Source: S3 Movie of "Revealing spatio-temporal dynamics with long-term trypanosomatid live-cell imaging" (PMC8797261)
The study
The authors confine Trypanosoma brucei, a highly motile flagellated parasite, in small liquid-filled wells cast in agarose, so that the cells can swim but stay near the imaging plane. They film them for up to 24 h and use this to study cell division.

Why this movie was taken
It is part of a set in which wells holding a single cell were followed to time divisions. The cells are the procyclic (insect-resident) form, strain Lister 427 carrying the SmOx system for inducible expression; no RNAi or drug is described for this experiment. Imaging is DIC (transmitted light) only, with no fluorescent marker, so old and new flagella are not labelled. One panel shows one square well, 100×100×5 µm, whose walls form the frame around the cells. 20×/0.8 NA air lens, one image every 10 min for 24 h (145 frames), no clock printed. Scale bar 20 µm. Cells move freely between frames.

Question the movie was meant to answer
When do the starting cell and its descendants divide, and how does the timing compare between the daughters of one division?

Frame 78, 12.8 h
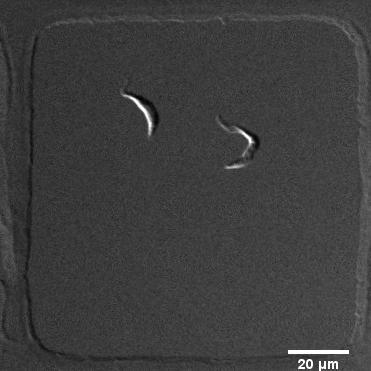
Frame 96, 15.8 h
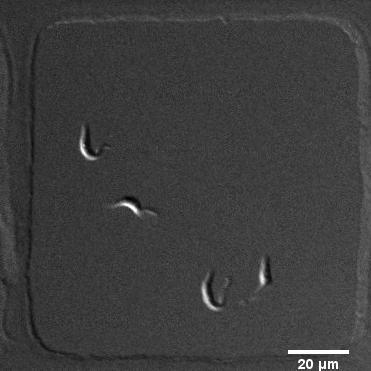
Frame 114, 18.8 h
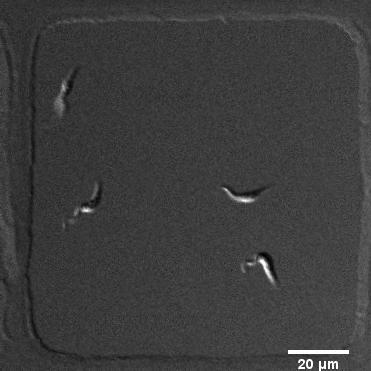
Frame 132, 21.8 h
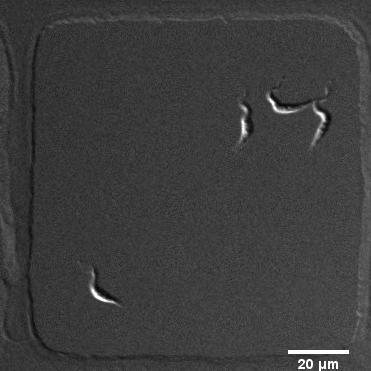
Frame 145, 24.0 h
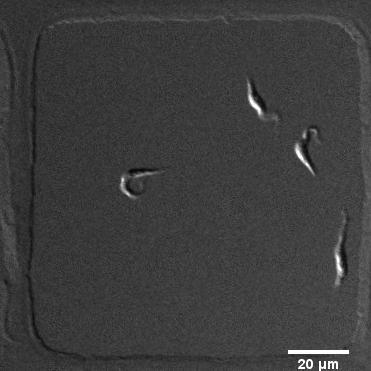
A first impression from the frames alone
Third generation starts at normal size, then grows little and misses its mother's division time. Seen: the first granddaughter pair is still undivided at about 10.2-10.5 h of age, whereas its mother needed 8.2-8.7 h. By the notes' measurements, newborn outline area is about the same in both generations (about 69 versus 65-71 µm²). The granddaughters reach a median of only about 84 µm², while the previous generation reached about 105-109 µm² before dividing. Inference: small birth size does not explain the delay, so a lower growth rate or a cell-cycle pause is more likely. The cells keep changing position and bending, so motility is retained while growth slows. Arithmetic from the stated well size: 100×100×5 µm is about 50 pL, so one cell corresponds to 2×10^7 cells/ml and four cells to 8×10^7 cells/ml. That is above the usual exponential range of procyclic batch cultures, although exchange through the agarose may relieve it. Local depletion, acidification, a density response, accumulated imaging stress or ordinary variation could each contribute.

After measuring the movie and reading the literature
Third-generation trypanosomes grow slowly in one well
In this one well, all four granddaughter parasites are still undivided at 24 h, and their average outline starts at normal size but nearly stops growing about five hours after birth; similar stalling appears clearly in one of three other movies tested for it or for late division, but not in a well that reached nine cells.

What cannot be tested comes first: this film carries no DNA, flagellar, pH or nutrient signal, and no sister well of the same run was available. The cause of the slowing is therefore open.

What is seen holds. The founder divides at 5.3 h, its daughters near 13.8 and 14.5 h, and four of four granddaughters are undivided at 24 h, in agreement with the paper's 320, 820 and 870 min. They are then about 10.2 and 9.5 h old; their mothers took about 8.3 and 9.2 h.

The delay alone is weak evidence. By my reading of Fig 2B, about a quarter of faster daughters and over two fifths of slower ones are undivided at that age, and fourth divisions are uncommon in sentinel wells. Four cells of one lineage are not independent.

Growth says more. Mean outlines begin alike, 80 µm² for daughters and 78 for granddaughters. Daughters rise to 116 by 7-8.5 h; granddaughters level off at 86-88. Proportional growth is about 6% against 2% per hour, and near zero over the last five hours. Contours scaled to each cell's own signal agree, and contrast is flat; the strictest thresholds are noisy. Early third-generation growth is not clearly slower, so the late plateau carries the difference. Outline is not volume, and individuals cannot be followed.

Other movies divide. S8 sentinels also reach four, grow briefly and plateau. S5 granddaughters divide after about 11 h against 8 h for their mothers, but their late growth is too noisy to judge. Both carry fluorescence illumination and perturbed partner cells, and the S8 clock is uncertain. Against a general effect, the left S1 well, which reaches nine cells by the paper's count, keeps gaining area late. The right S1 well points the same way with an interval that reaches zero under one contour setting, and its second generation was itself slow. So one clear repeat, one uncertain, one against.

Well crowding is therefore insufficient as sole cause, which undercuts the reader's cells-per-millilitre argument, although S1 is a different run and lens. The best reading is late slowing specific to this run or lineage, with motility retained, through stress, ageing medium or chance; that is inference.

The source paper reports the divisions and warns of toxicity in general. I found no size or third-generation measurement in the passages and figures opened; Fig 5, S1 Fig and S2 Fig were not opened. Slowing of dense procyclic cultures is known in bulk. What remains new is one growth curve by generation: a modest caution for scoring late divisions in microwells.

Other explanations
1. Cell number in one well (depletion, acidification, density response), about 10% as sole cause. For: slowing follows the four-cell stage; autophagy rises in dense procyclic cultures. Against: the left S1 well goes from 2 to 9 cells by the paper's count, and its area rises about 0.05/h late by noise threshold, 0.038-0.040/h by self-scaled contours, intervals above zero. Caveats: another run and lens, and S1 brightness rises with time, which could enlarge noise-threshold masks. The right S1 well is weaker: late slope 0.047/h (0.002-0.088) or 0.037/h (-0.007 to 0.075).
2. Ordinary variation between lineages, including growth, about 20%. Fig 2B read by eye leaves about 23% of first and 43% of second daughters undivided at 615 min; D4 in 8% of sentinel wells. Late division alone is unremarkable. A plateau in one lineage cannot exclude this.
3. Artefact of focus, posture, overlap or segmentation, about 5%. Against: agreement of methods and flat contrast. Thickness is unmeasured.
4. Cell-cycle pause (for example G1): untested, and compatible with the first explanation.
5. Small birth size: not supported as a mean effect (78 against 80 µm²).

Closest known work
Nearest: PMC8797261 (source; opened): same movie and division timing, general toxicity warning. Left as new: only the outline-growth curve by generation for this one well, and its comparison with S1, S5 and S8. PMC3974859 (opened at passages): autophagy rises as undiluted procyclic cultures become dense; a bulk slowdown of a similar kind, without single-cell growth. PMC6771564 (opened at passages): procyclic old- and new-flagellum daughters remodel differently in G1 with equal G1 duration; sisters in fixed cells, not generations. PMC8157246 (search listing only): enzyme activity varies with procyclic density and glucose. The searches found no single-cell growth curve by generation in procyclic T. brucei.

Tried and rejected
Brightness or focus drift: background and in-mask contrast flat. Threshold dependence: six settings plus self-scaled contours, with noisy results at the strictest. Following each granddaughter: not possible at 10-min spacing. S1 values at frames 57-72 and the first 20 frames are contaminated by well edges and not used as levels; fits over frames 24-90 include some of them and are therefore unreliable. A first self-scaled run returned nothing. S4 as a test: its second generation divides only at 980-1090 min. Well crowding as sole cause: contradicted by the S1 left well. Not run: DNA or flagellum count, imaging-dose or medium-exchange comparison, other wells of this run.

